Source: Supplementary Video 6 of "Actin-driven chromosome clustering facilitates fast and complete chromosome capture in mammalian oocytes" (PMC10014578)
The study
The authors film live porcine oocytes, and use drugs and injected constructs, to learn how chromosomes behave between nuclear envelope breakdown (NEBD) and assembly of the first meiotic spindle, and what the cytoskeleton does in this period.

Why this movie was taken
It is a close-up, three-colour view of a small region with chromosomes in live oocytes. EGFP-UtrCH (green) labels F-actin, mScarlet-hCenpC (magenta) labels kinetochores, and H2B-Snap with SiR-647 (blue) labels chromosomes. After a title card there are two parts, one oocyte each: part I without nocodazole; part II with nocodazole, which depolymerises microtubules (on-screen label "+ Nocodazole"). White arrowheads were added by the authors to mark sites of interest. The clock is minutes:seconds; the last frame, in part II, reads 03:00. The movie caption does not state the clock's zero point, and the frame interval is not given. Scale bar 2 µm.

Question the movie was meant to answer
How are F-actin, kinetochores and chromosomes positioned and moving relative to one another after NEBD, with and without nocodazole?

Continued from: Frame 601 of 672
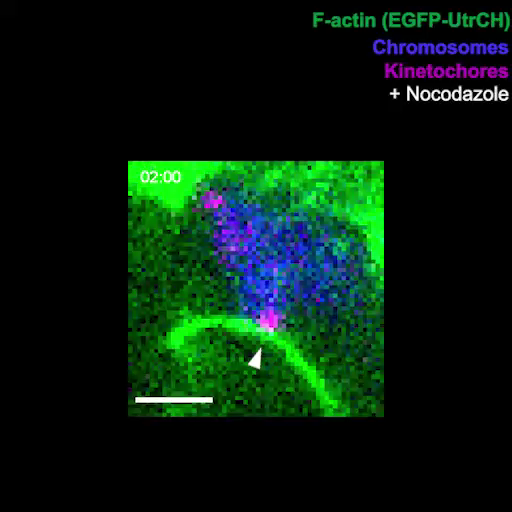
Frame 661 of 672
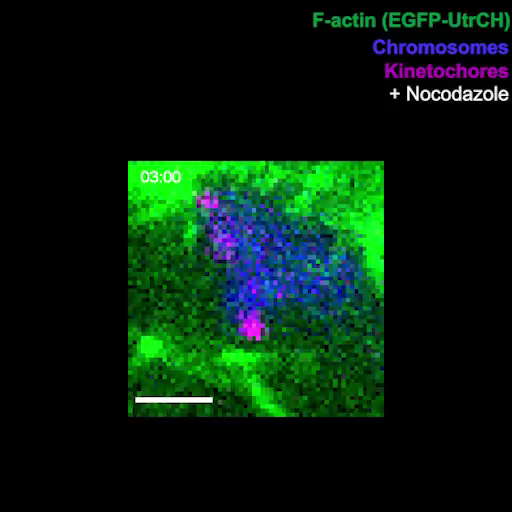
The actin-kinetochore link survives a reversal of direction and is then lost from view, which suggests that it is real but dynamic. By 02:30 the lower kinetochore has swung about 0.3 µm back toward where it was at 01:30, still touching the cable, which turns back the same way by 0.35-0.4 µm. The opposite kinetochore moves only about 0.15 µm, so the chromosome pivots rather than drifting as a whole. Going and returning together is harder to explain by chance overlap, and actin remains the likelier carrier in nocodazole, though local flow could sway both. By 03:00 the cable has withdrawn from the chromosome to about its position at 00:00, its right arm sweeping on by 0.7 µm or more while the kinetochore follows by only about 0.2 µm, leaving a gap of roughly 0.3 µm. The cable's middle is now diffuse between a bright left end and the right arm, so it may have severed, disassembled or left focus.

After separation the kinetochore does not recoil toward its chromosome, and the two foci stay about 3.5 µm apart, so my earlier hint of tension is weakened, although an unseen link could still hold it. Its net sideways displacement since 00:30 is nearly zero. A third, diffuse CENP-C patch near the upper focus also makes the pairing less certain. The treated oocyte thus supports transient contact and joint movement, probably without microtubules, but does not show cable shortening or clustering.

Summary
After nuclear envelope breakdown, the oocyte must gather dispersed bivalents in a large cytoplasm. The movie shows chromosomes at the edge of an actin-poor region, probably former nuclear space, crossed by F-actin cables. With microtubules present, chromosomes and the network boundary first shift together (00:00-01:30). Cables then lie at both paired kinetochores at 03:00 and are gone from view at 04:30. Chromosomes move back and forth rather than steadily. From 07:30 to 09:00 one kinetochore and the upper part of a long cable swing sideways together, beyond the shift shared by the surroundings; the next step fits a pull along the cable, but shortening is not established. From 12:00 a forked cable spans two chromatin groups, which draw closer until 16:30, partly with the surrounding actin.

In nocodazole, a cable moves to a kinetochore by 00:30 and stays at or very near it until 02:30. The two swing one way by 02:00 and back by 02:30. By 03:00 the cable has withdrawn and a gap has opened. Contact is therefore dynamic and probably does not need microtubules.

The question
Partly. F-actin lies against or near chromatin and intermittently meets individual kinetochores, in untreated (03:00, 09:00, 12:00) and nocodazole-treated oocytes (00:30-02:30). Joint movement is clearest at 07:30-09:00 without the drug and 01:30-02:30 with it, where kinetochore and cable reverse together while the opposite kinetochore barely moves, arguing against whole-oocyte drift. The gap at 03:00 in nocodazole shows that contact can end. Actin is thus a plausible carrier, but towing by cable shortening is not shown and local network flow is not excluded. Gathering appears only in the untreated oocyte, which was followed for longer. One oocyte per condition, apparently one focal plane, and no microtubule marker limit the conclusion.

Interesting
1. In both oocytes the clearest joint movement is sideways to the cable, and in nocodazole the kinetochore meets the cable partway along and sways back and forth with it. Cables may sweep kinetochores rather than reel them in. Moderate confidence in the geometry, low in the mechanism. Test with fast volumetric imaging, photoactivated marks on actin, cable cutting, and myosin or formin inhibition.

2. In the untreated oocyte, apparent kinetochore spacing rises to about 2.7 µm at 06:00 and falls to 1.7 µm at 09:00, whereas the treated pair stays at 3.2-3.6 µm over its 3 min. Fluctuating forces may stretch and relax a bivalent, or it may tilt, or the foci may be different kinetochores. Low confidence, because extra foci appear in both oocytes and pairing is uncertain. Test by three-dimensional tracking with a bivalent-axis marker.

3. F-actin also follows chromatin away from visible kinetochores: bundles beside the left group shift with it at 12:00-15:00, and the forked cable at 12:00 reaches left chromatin short of its brightest kinetochore. The network could push, carry or bridge chromosome arms. Low to moderate confidence, since UtrCH may itself stabilise filaments. Test with injected DNA-coated beads lacking kinetochores, acute CENP-C depletion, and another actin probe.

